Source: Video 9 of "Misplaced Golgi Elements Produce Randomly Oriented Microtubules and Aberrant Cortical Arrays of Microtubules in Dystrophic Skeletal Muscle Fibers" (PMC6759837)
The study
The authors compare Golgi elements (small Golgi stacks that serve as microtubule-organizing centers, MTOCs) and microtubules in the cortex of muscle fibers from wild-type mice and mdx mice, which lack dystrophin and model Duchenne muscular dystrophy. They use live imaging, drug washout and staining.

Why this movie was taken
It is a close view of one MTOC and its surroundings in a live mdx fiber, paired with a wild-type example (Video 8). The fiber comes from the flexor digitorum brevis muscle. Green is GFP-tubulin, which labels microtubules; Golgi elements are not separately labelled. Single panel, confocal. The related recordings (Videos 1-7) were made at 37°C at 93 frames per minute (about 0.65 s per frame); the rate of this clip is not stated separately. There is no printed clock or scale bar, and the orientation of the fiber axis in this crop is not stated.

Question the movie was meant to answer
Where, when and in which directions do microtubules grow around an MTOC in an mdx fiber, and how does this compare with wild type?

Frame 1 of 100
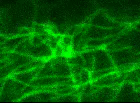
This is the cortex of a living mdx muscle fiber, where microtubules form a shallow lattice under the plasma membrane. Mature fibers lack a working centrosome. Other work shows that small, dispersed Golgi elements, along with the nuclear envelope, nucleate microtubules, whose plus ends then grow outward, pause and shrink by dynamic instability. In normal fibers dystrophin binds microtubules and helps hold them in an orderly grid; without it the lattice is disordered. The movie tests whether an MTOC still sends out microtubules, how often and in which directions, when that guide is missing.

At the start, GFP-tubulin is concentrated in a large, irregular, branched cluster with tubulin-poor gaps, the likely MTOC. Golgi membranes are not labelled, so crossing or bundled microtubules could add to its brightness. Thick strands, probably bundles, join the cluster on several sides, and most of the surrounding ones share one rough axis. Thinner oblique and transverse strands link them, meeting at smaller bright nodes that may be minor MTOCs or just crossings. The network is therefore already dense and connected. One frame cannot show which strands are growing or where their plus ends lie; the diffuse haze probably includes unpolymerized tubulin and out-of-focus microtubules.

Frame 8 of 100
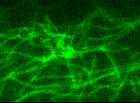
The MTOC cluster appears to be sending microtubules outward. From its branched upper arm, a thin GFP-tubulin projection appears and advances a short way over successive frames into the tubulin-poor area beside the lattice, steeply across the dominant axis. Steady tip advance fits plus-end polymerization. However, the arm loses much more tubulin than the projection gains, so existing microtubules may instead be splaying or sliding out of a bundle, and its minus end can't be traced to a nucleation site.

Most of the lattice around the core holds. The transverse strand between the cluster and the longitudinal bundles stays continuous, dimming little more than the whole field does. Farther out, the transverse polymer beyond those bundles fades, a neighbouring transverse strand weakens, and the strand leaving the node on the core's far side draws its outer tip back toward that node. Shrinkage is plausible there, since the loss is local.

The core and most thick bundles persist, suggesting a longer-lived scaffold with changing thin strands. If the related videos' rate applies, this took about 4.5 seconds.

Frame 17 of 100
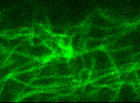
The MTOC cluster keeps its tubulin-rich core while its thin connections turn over. The transverse strand from the core toward the longitudinal bundles stays continuous until about frame 14. It is then lost progressively from its lattice end toward the core, leaving only a stub there by frame 17. Loss that runs inward along the strand is what a microtubule, or a few together, would give when depolymerizing from the plus end toward a minus end held at or near the core. A uniform focus change would dim the whole strand at once, though a tilted strand leaving focus is not excluded.

The projection that had advanced from the upper arm becomes faint without building a lasting link, consistent with an exploratory microtubule shrinking or leaving focus. Meanwhile, an oblique strand on the cluster's flank becomes more distinct where the arm was more diffuse, perhaps through bundling or rearrangement of existing polymer.

Most longitudinal bundles persist, strengthening the case for a longer-lived scaffold carrying short-lived cross-links. Because GFP-tubulin marks whole microtubules, these changes alone do not show how many originate at the MTOC.

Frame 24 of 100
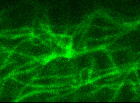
The MTOC cluster is losing polymer from some arms while its core and main connections hold. The inner oblique arm on its upper flank dims gradually over several frames, and the thinner oblique strand beside it also weakens, so the rearrangement I noted there was short-lived. The stub left by the transverse strand disappears by about frame 19, finishing the inward loss and consistent with a microtubule depolymerizing back to the core. Fine transverse strands beyond the core also fade at their near ends but remain attached to the neighbouring longitudinal bundle.

On the flanking side, a strand running from the cluster's node toward the next longitudinal bundle loses the part nearest the node, while its outer part remains. That leaves the node with one connection fewer, through shrinkage or by the strand pulling away. Meanwhile, a faint arched strand farther out becomes clearer. Gains and losses side by side argue against a uniform focus drop, but local tilting remains possible. No clear new growing tip leaves the core, so this interval says little about its nucleation rate.

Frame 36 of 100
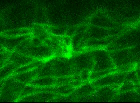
The MTOC cluster keeps its core while its outer arms are rebuilt, and the clearest outward growth lies at the node on its far side rather than the core. From that node, a thin strand already runs part of the way along the dominant axis, away from the cluster. Its outer tip, which had drawn back earlier, now starts to move outward again and keeps advancing to the end of the interval, while the part near the node stays equally bright. Advance confined to the tip fits plus-end regrowth of existing microtubules. Its origin could be the node or a microtubule passing through from the core. The bundle linking the core to this node also gains some tubulin midway.

On the core's upper flank, the dimmed inner arm gives way to a short prong beside the main stem, so that side now looks forked. Farther out, the oblique arm tip is replaced by a strand closer to the dominant axis, reaching toward neighbouring longitudinal bundles. Faint projections beyond it build no strong link. Splaying or sliding of existing microtubules could produce these changes as readily as nucleation.

The outer arched strand dims again, so its earlier gain was short-lived or focus-dependent.

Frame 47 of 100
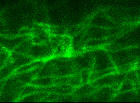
A growing strand enters the scene from outside this MTOC. It comes in from the far side of the Y-shaped junction, away from the cluster, and its tip passes through the junction at about frames 37-39. It then heads across the gap toward the bundle that leaves the cluster's flanking node. The front moves steadily and leaves brighter polymer behind it, which fits plus-end growth of one or a few microtubules better than sideways swinging. The far-side node also extends: its strand along the dominant axis keeps advancing, and late on a short prong starts from it at a slight angle.

The MTOC cluster itself is shifting polymer from its broad core into its flanking bundle and outer arms. The upper core, filled early on by the inner prong of the fork I noted, gradually thins until tubulin is concentrated at its base. The main stem persists as a narrower strand bending into the arm above. The flanking bundle extends farther past its node, and a short spur appears between core and node late on. Growth along existing microtubules, sliding or zippering could explain this.

On the outer flank, the oblique arm sharpens and a short strand closes a small loop, while one of two parallel strands beyond it breaks up.

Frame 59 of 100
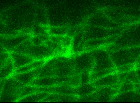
The strand growing out of the Y-shaped junction completes its crossing and joins the bundle that runs from the cluster's flanking node, at about frame 53. Its front then keeps moving along that bundle, away from the cluster, at much the same speed. The tubulin that builds up at the meeting point is therefore best read as a plus end turning onto an existing track, rather than an old microtubule swinging into place. The part of the strand on the junction's far side dims meanwhile.

Other growth surrounds the MTOC. From the upper arm, a thin strand lengthens past the core's top along the dominant axis. At the node on the core's far side, the short prong extends until it meets a thinner strand beside the bundle. Its near end starts at the node, but splaying of the bundle is not excluded.

The core persists and its inner upper part partly refills, while the small outer loop breaks up. Farther off, a segment of a longitudinal bundle is lost within a few frames, starting at its outer end and running inward, near a fading transverse strand. Such rapid, directional loss fits depolymerization, and it qualifies my long-lived scaffold idea: segments of these bundles can also be lost.

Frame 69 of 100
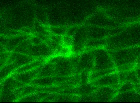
Rapid loss now dominates around the MTOC cluster. The link from the Y-shaped junction, which had reached the flanking bundle, holds for the first frames and then disappears within about six, starting at the bundle and running back toward the junction. This is more than twice as fast as it grew. Slow growth followed by faster shrinkage is the signature of dynamic instability, so contact did not stabilize this link. The bundle keeps its new brightness past the old meeting point, so not all the polymer there belonged to the lost link. On the core's far side, the oblique prong at the node and the strand it had met shrink back toward the node just as fast.

One strand grows against this trend. From a bright spot on the bundle between the core and the far-side node, a thin strand advances slowly across the dominant axis into the gap below.

The cluster keeps its dense base but swaps its upper connection. The outer stem, still sharp early in the interval, dims from its middle onward, while an inner strand strengthens between the core and the crossbar above. Local depolymerization with growth or bundling beside it would fit, as would microtubules sliding sideways, so this is not clear evidence of new nucleation.

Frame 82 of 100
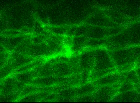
The MTOC cluster draws its polymer into a more compact core while several strands around it lengthen at once. At first the core's tubulin is hooked around a small gap; the gap fills by mid-interval, leaving a dense column. The inner strand to the crossbar, which I described as strengthening, blurs into a broader, weaker connection. Bundling or sliding of existing microtubules explains this more simply than a burst of nucleation.

From the corner where the crossbar meets the core's top, a thin strand starts early and advances steadily, roughly along the dominant axis, into a tubulin-poor area. Plus-end growth fits well, although its minus end is hidden in the core's glare. The transverse strand from the bundle beside the core reaches the fine strands below by about frame 77, and it is still there at the end. Farther off, the bundle segment that had been lost begins to regrow along the same path.

Beyond the upper arm, an oblique strand creeps outward and becomes sharper, and tubulin concentrates where it meets a longitudinal strand. This could be a crossing, newly bundled microtubules or a minor MTOC. Extensions therefore run both along and across the axis, and the main bundles persist.

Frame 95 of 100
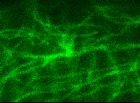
The MTOC cluster and its neighbours now extend several strands together. From the node on its flanking bundle, a straight strand lengthens along the dominant axis, away from the core, between about frames 81 and 92, and brightens behind its tip. It advances in two steps, the fastest growth of the movie, and fits plus-end growth, probably of several microtubules or along the faint strand already there. The node's older oblique connection dims slightly near the node but is not lost. A new short stub buds from the node beside it, so the straight strand was not made simply by swinging the old one.

On the opposite side, the crossbar strand keeps advancing at a steady pace, bending off the dominant axis as it goes, and a second thin strand grows beside it from the far-side bundle. The lost bundle segment farther off completes its regrowth by about frame 91. In contrast, the transverse strand beside the core vanishes within a few frames near the end, again faster than it grew.

The core's dense column opens into a fork above a narrow base, so its compaction was temporary. The bright spot beyond the upper arm disperses as the strands there shift, making a crossing or transient bundle likelier than a minor MTOC.

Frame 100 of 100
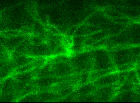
The MTOC cluster keeps its outgoing strands while the node on its flanking bundle builds another connection. The straight strand that had just extended from this node persists without clear further advance. Meanwhile, the new stub beside it lengthens into a thin strand reaching toward the next longitudinal bundle, along the route where a connection was lost early in the movie. The older oblique strand above it is still present, so this is added polymer and not the same strand swinging across, though growth and re-bundling cannot be separated.

On the other side, the crossbar strand's tip moves farther out at the same pace as before and the strand stays evenly bright behind it, which supports sustained plus-end growth over roughly 30 frames.

Overall, this mdx MTOC retains a tubulin-rich base amid continual remodelling. Strands extend along and across the dominant axis, and several are lost again faster than they grew, as dynamic instability predicts. Many start at nodes and side bundles, while the crossbar strand starts at the core's edge. Nucleation at the core is plausible but not directly resolved, because GFP-tubulin does not show minus ends.

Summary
In this living mdx fiber, cortical microtubules form a connected lattice around a tubulin-rich cluster, the likely MTOC. Times assume the related videos' 0.65 s per frame, giving about 64 s in total. The cluster starts broad and branched. A transverse strand is lost from its lattice end back to the core around frames 14–19 (8–12 s), and the inner arm dims by frame 24, while the base stays bright. The strand leaving the far-side node, present from the start, draws its tip back and then extends it through frames 26–47 (16–30 s). A strand from beyond the Y-shaped junction crosses to the flanking bundle by frame 53 (34 s), turns along it, and its crossing link shrinks away by about frame 66 (42 s). A transverse strand grows from the bundle beside the core over frames 59–77 (38–49 s) and vanishes around frames 92–96. A strand grows from the core's upper corner from about frame 70 to the end, another from the flanking node in frames 81–92 (52–59 s). A persistent hub thus carries strands that grow and shrink independently, with bundling and sliding probably contributing.

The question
The movie answers this in part. Tips advance from the far-side node (along the axis), the upper arm (along, then obliquely), the bundle beside the core (across), the core's upper corner (along, bending oblique) and the flanking node (along). Growth is present throughout but more strands extend together after frame 70. One strand grows in from outside the cluster, so not all local polymer comes from this MTOC. The wild-type MTOC in Video 8 has a compact core in a lattice lying mostly along two perpendicular directions. It also sends out strands repeatedly, in several directions including oblique ones, and these too shrink faster than they grow. In this single pair, outgrowth from an MTOC therefore looks similar, while the surrounding lattice is less orthogonal in mdx. Without a scale bar, a stated frame rate or more fibers, speeds and frequencies cannot be compared. GFP-tubulin also leaves minus ends and nucleation unresolved.

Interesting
First, the cluster's base stays in nearly the same place while its arms change (frames 1, 24, 47, 82 and 100). It may be anchored, perhaps to a Golgi element. I am confident of the persistence, not the cause. Imaging a Golgi marker with GFP-tubulin, then displacing Golgi membranes, would test this.

Second, growth and loss look different. Tips advance over about 10–30 frames, but strands vanish in about 3–8, usually from one end to the other, and one lost bundle segment regrows along the same path (frames 48–54, then 74–91). This fits dynamic instability better than focus drift, and my confidence is fairly high. EB3 comets with a tubulin label should mark the slow advances and be absent from the fast losses.

Third, the strand from the Y-shaped junction turns onto the flanking bundle (frames 53–64), and the flanking-node extension follows a faint older strand. Existing microtubules may therefore guide new ones without dystrophin. My confidence is moderate. A transverse link at the far-side node also lasts to the end, whereas others disappear. Photobleaching it, or staining for detyrosinated tubulin afterward, could separate stable polymer from repeated regrowth.

